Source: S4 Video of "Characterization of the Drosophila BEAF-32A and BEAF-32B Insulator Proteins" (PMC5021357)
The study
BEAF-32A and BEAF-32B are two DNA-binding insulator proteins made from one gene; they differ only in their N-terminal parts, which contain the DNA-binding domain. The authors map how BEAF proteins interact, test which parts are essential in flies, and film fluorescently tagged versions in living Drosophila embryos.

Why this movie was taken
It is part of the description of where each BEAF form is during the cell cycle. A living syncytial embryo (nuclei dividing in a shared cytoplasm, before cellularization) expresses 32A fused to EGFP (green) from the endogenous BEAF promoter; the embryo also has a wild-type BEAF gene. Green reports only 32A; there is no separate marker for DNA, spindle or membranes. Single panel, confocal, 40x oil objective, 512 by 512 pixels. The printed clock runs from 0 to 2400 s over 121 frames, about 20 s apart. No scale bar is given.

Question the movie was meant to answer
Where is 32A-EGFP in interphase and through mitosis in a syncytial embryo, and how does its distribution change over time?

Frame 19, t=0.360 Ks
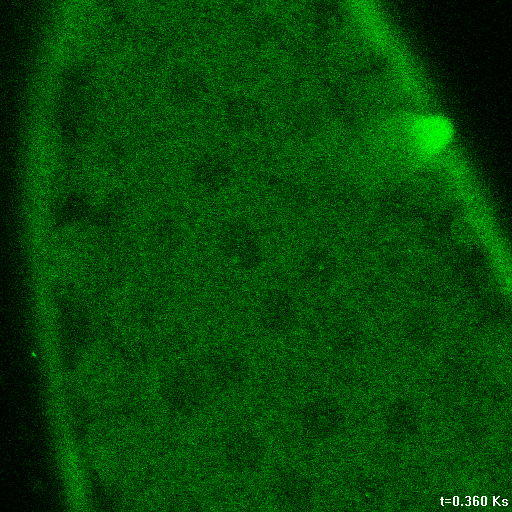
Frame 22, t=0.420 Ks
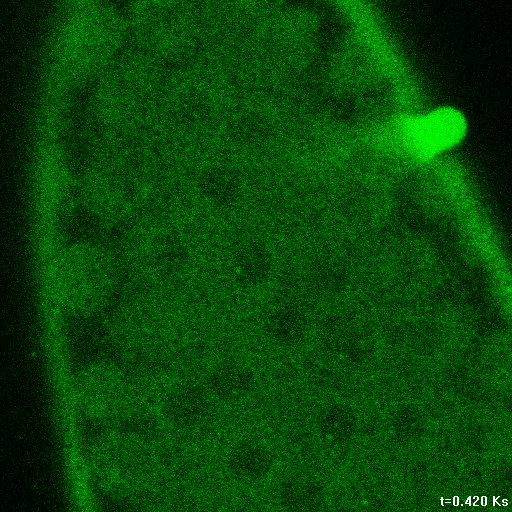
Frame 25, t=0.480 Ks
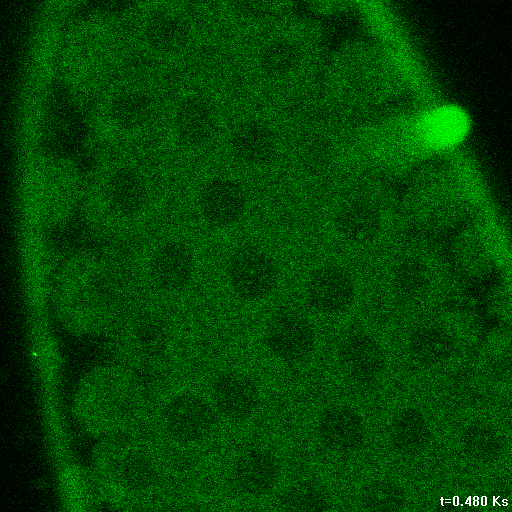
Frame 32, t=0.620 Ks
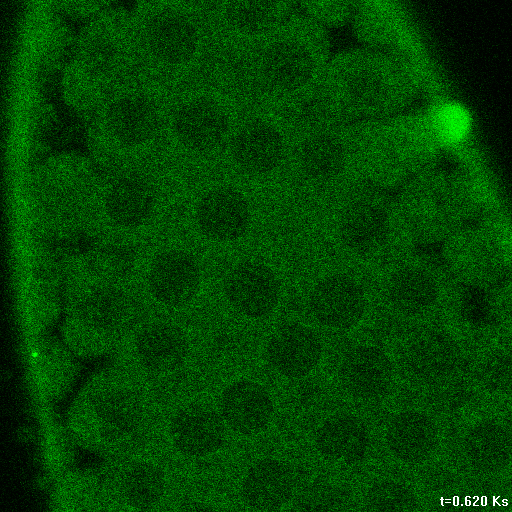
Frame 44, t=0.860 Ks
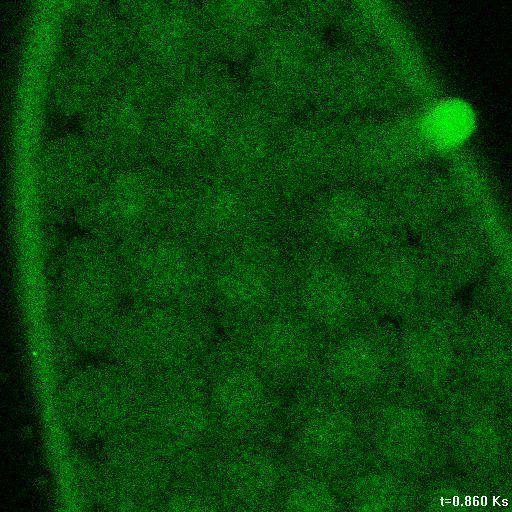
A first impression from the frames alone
A DNA-binding insulator is kept out of interphase nuclei and reaches the chromosomes mainly in mitosis. Frames: re-formed nuclei are dark from about 300 s, fall to about two thirds of the cytoplasmic signal by 540 s, stay excluded to about 820 s, then equalize and slightly exceed the cytoplasm by 860 s, with foci from 880 s. This reverses the simple expectation for a chromatin protein, which would be imported in interphase and released in mitosis. Inference: 32A's import signal may be masked or saturated, it may be held in cytoplasmic complexes, or untagged BEAF may outcompete it. Its access to chromosomes at these stages may then depend on envelope opening, so that binding is set once per mitosis.

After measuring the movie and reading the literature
Insulator protein sits outside early fly nuclei
In early fly embryos, the DNA-binding protein BEAF-32A becomes scarce inside each re-formed nucleus and floods back as chromosomes condense for mitosis, as the source paper already reports; in metaphase its signal fills the spindle area and only slightly favours the chromosomes.

An insulator protein might be expected in the nucleus in interphase and shed in mitosis. Nuclear 32A-EGFP here does the reverse, and the observation holds. In S4 the mean ratio of 18 tracked nuclei falls to about 0.67 at 560-640 s, is 0.81 at 820 s, 1.02 at 840 s and 1.36 at 920 s, against 1.0 at cytoplasmic null sites. The discs are nuclei: in S6 they coincide with H2Av, and 6 of 6 read 0.42-0.48 at 420 s. All 3 other syncytial BEAF movies agree, including 32B-mRFP, so this is not special to 32A or EGFP. H2Av stays nuclear, and germ-band nuclei hold BEAF.

No envelope marker, inert fusion or bleaching experiment was filmed, so mechanism is untested. What is seen is that in S6 nuclei go from 0.48-0.63 to 1.07-1.18 in one 30 s frame as chromosomes condense. I infer that the envelope becomes permeable.

Whether 32A reaches chromosomes is less clear. In metaphase it fills a broad oval while H2Av forms a plate; 26 of 28 repeated measurements put chromatin under 10% above a rotated control, yet 21 of 28 are positive. In anaphase and telophase 28 of 28 are positive by 10-31%, with an imperfect control. So some binding is likely. An inert tetrameric GFP also concentrates in the nuclear volume at envelope breakdown in worm oocytes, so a mitotic excess need not mean binding.

'Binding is set once per mitosis' was not tested, since brightness is not site occupancy. Evidence on refilling within interphase is mixed: S4's second interphase loses nuclear contrast before its next switch, possibly by focus, and 32B fades before 32A in S3; but 32B in S5 stays dark and S6 plateaus near 0.58. The apparent S3 rise in a check reaches the noise floor and is not relied on. Competition by untagged BEAF is unlikely, as the source reports similar behaviour in a BEAF-null background.

One detail differs from the source's 'excluded as they reform'. In S6, 6 of 6 and 13 of 13 telophase nuclei begin above 1, then fall while swelling. Pure dilution fits only with an offset of 25, which the image contradicts (dark regions near 16); lower offsets require some import or haze, interphase 2 shows rising content, and a time exponential fits better. Dilution with slow import remains a one-embryo hypothesis.

The main finding is already in the source text, Fig 5D-F (5F is this embryo) and S3 Fig. Zelda behaves oppositely in similar embryos. The deciding test is an inert fusion of similar size with calibrated background.

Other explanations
1. Exclusion at re-formation (source wording). For: dark discs early in interphase in all four embryos. Against: S6 telophase values above 1 in 6 of 6 and 13 of 13. 0.25.
2. Dilution of trapped protein by swelling with almost no import (S6 only). For: with assumed offset 25, content stays 0.91-1.09 over a fourfold volume rise in interphase 1. Against: the darkest smoothed S6 region is about 16, so a uniform offset of 25 is too high; offsets 15 and 0 give content rising to 1.35 and 1.74, and interphase 2 to 1.57 and 1.77; a time exponential with one more parameter fits better (rms 0.015 vs 0.031; interphase 2 0.015 vs 0.025). Out-of-focus haze could still make up the difference. 0.2 in strict form; dilution as a contributor with slow import 0.5.
3. Active export, or masked import signal: not tested. 0.25.
4. Size effect of fusion and oligomers: not tested. S5 32B-mRFP discs are as dark (0.44-0.45), so not special to 32A or EGFP; BEAF can form trimers. 0.5 as contributor.
5. Competition by untagged BEAF: source reports similar results in a BEAF-null background. 0.05.
6. Yolk or optical artefact: refuted by H2Av overlap. <0.01.
These are partly overlapping, so probabilities do not sum to 1.

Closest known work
Nearest: PMC5021357 (opened), the source: same movie, same exclusion and pre-mitotic entry, unquantified. Left as new: only numbers (N/C, flip within one 30 s frame, telophase values above 1 in S6).
PMC6281682 (opened): GFP-Zelda does the opposite, going to cytoplasm in mitosis and returning quickly to nuclei.
PMC8897465 (opened): GAF-GFP largely displaced in mitosis, clear chromosomal pool stays.
PMC11222656 (opened): tetrameric GFP concentrates in nuclear volume at envelope breakdown; inert probe, worm meiosis; cites tubulin and dextran enrichment in Drosophila.
PMC9897672 (opened): BEAF-32 binds widely at NC14; no import imaging in passages read.
PMC4674064, PMC4114980 (abstracts only): CP190 and Chromator redistribute to spindle in mitosis.
Source cites NONA, Hrb57A and Rod for somewhat similar dynamics.

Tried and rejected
Threshold segmentation picks noise as bright and dark objects in every frame; not used. Peak-picked S3/S5 ratios share this bias: in mitotic frames with no dark nuclei they still read 0.73-0.77, so the apparent S3 rise from 0.53 to 0.76 reaches the noise floor and is not used as proof of import; 32A discs are still visible late in that interphase. Disc detection in S4 interphase 2 failed; five-frame means were used. Offset 25 in S6 is contradicted by dark regions near 16. Bleaching and saturation do not explain the flip. Axial blur could pull small nuclei toward 1 but not above it. One search on swelling and import was refused, quota used.

